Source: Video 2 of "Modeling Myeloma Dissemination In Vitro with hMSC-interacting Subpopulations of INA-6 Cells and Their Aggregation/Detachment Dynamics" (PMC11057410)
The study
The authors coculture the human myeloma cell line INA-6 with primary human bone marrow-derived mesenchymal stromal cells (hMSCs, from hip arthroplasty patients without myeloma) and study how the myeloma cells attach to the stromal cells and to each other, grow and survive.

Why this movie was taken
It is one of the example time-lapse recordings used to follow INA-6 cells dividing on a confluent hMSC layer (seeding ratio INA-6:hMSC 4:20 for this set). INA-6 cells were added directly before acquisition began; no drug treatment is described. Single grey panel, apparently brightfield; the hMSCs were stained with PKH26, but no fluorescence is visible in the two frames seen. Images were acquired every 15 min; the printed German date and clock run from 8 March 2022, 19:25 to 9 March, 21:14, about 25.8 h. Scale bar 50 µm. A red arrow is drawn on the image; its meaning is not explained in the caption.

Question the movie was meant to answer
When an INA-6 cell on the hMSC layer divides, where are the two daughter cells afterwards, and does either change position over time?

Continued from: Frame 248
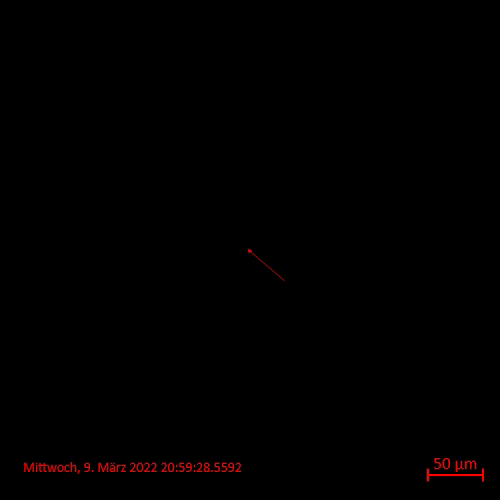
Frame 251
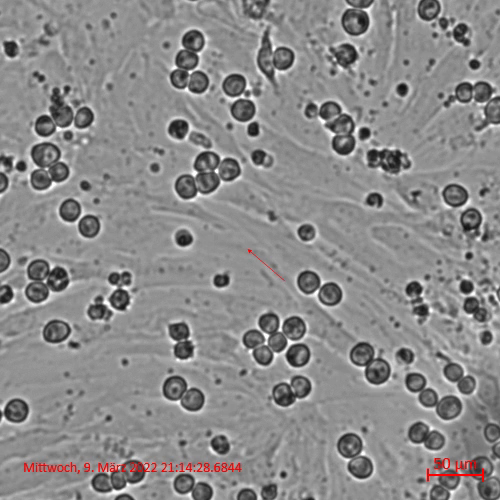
The INA-6 cells and stroma are intact at 21:14, so the blank was another imaging gap. The second lower-right spindle, round at 20:44, is now two small touching daughters: both spindles there have rounded up and divided within the hour. Sister-containing groups kept their contacts: four cells remain joined near the arrow tip, the six-cell rosette persists at lower centre, its former partner pair still touches below, and the newborn pair beside the upper-left remnants lies much as it did at 20:44. At top centre, a spindle lies against a round cell, probably the unequal sisters seen since late morning; if so, they have stayed together for about ten hours while only one visibly polarised.

Some newborn pairs are failing. At lower left, the cell that was spiky at 20:44 is now two dark, angular daughter-sized bodies still touching, and both daughters of the former bipolar cell have become spiky or blebbed about 90 minutes after birth, probably early apoptosis.

Overall, daughters usually start in contact, then may pivot, overlap, separate, stay joined or die together. One sister held mainly by a stroma-bound twin remains a plausible explanation, but brightfield does not show the attachments.

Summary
INA-6 myeloma cells lie mostly as round cells on an hMSC sheet, where they grow large, divide, regroup and sometimes die. At 19:25 most were single. Divisions began within minutes, the arrow-marked cell by 19:40, with bursts around 02:25-03:25 and 17:59-18:59; four cells of the second burst are daughters of two that divided in the first. Clusters grew both by division and by single cells and pairs joining, but contacts stayed exchangeable: groups split, rejoined and shed cells.

The sheet persisted but was not static. At least seven hMSCs rounded up, divided and flattened again (for example by 22:10, 03:25, 07:40 and 16:10), and INA-6 cells on or beside them were carried or pushed.

A few INA-6 cells became tapered or two-ended, apparently through adhesion to stroma, and at least four two-ended cells rounded up and divided (by 07:40, 19:44, 20:29 and 21:14). Blebbing and fragmentation, probably apoptosis, ran alongside division, so stromal contact did not protect every cell. By 21:14 the culture held many more pairs and clusters, though also more dying cells. Blank frames at 15:25 and 20:59 and the jump from 16:40 to 17:44 leave gaps in tracking.

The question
The movie answers this partly. Its answer on position is clear: newborn daughters usually start touching, and commonly one or both then move. The smaller marked daughter overlapped its sister at 19:55, lay on her far side by 20:10, and rocked beside her until 22:55. Sisters near the arrow tip overlapped almost fully at 18:44 and lay side by side by 19:29. A newborn upper-centre pair did likewise at 14:25-14:40. Others separated: one pair from 03:40, the marked round pair by 06:10, the lower-left pair by 08:55. One pair merged again.

Attachment is not resolved. Overlap means one sister probably lay on the other and rolled over it, but brightfield does not show which gripped the hMSC, and stromal movement contributes in places. Sisters can also differ in shape: after the top-centre division (by 10:55) one polarised while its twin stayed round.

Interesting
1. A division reversed. Two unequal lower-centre sisters born by 19:55 shared one outline at 21:55 and stayed a single body, of about their combined volume, until it left view after 04:40. Probably the midbody regressed, giving a binucleate cell. Confidence is moderate, from one pair without a nuclear label. Test: nuclear and membrane reporters, counting re-fusions with and without hMSCs.

2. Sisters keep the same cycle length even after parting. The marked sisters born by 19:40 both divided by 16:10 (about 20.5 h), their neighbours born by 01:25 both by 19:29 (about 18 h), and two upper-left pairs after about 14.5-16.5 h, sisters within 45 minutes. Correlated sister cycles are known in leukaemia cells (PMC6303304). Confidence is fairly high for the first family, moderate for those crossing the clock jump. Test: FUCCI lineage tracking on and off stroma.

3. Newborn sisters may die together. One upper-right pair present by 15:40 had fragmented by 16:40, and two lower-left pairs turned spiky by 21:14. Division errors, the medium disturbance or poor attachment could explain it. Confidence is low to moderate. Test: annexin V with a chromosome label, comparing attached and detached pairs.

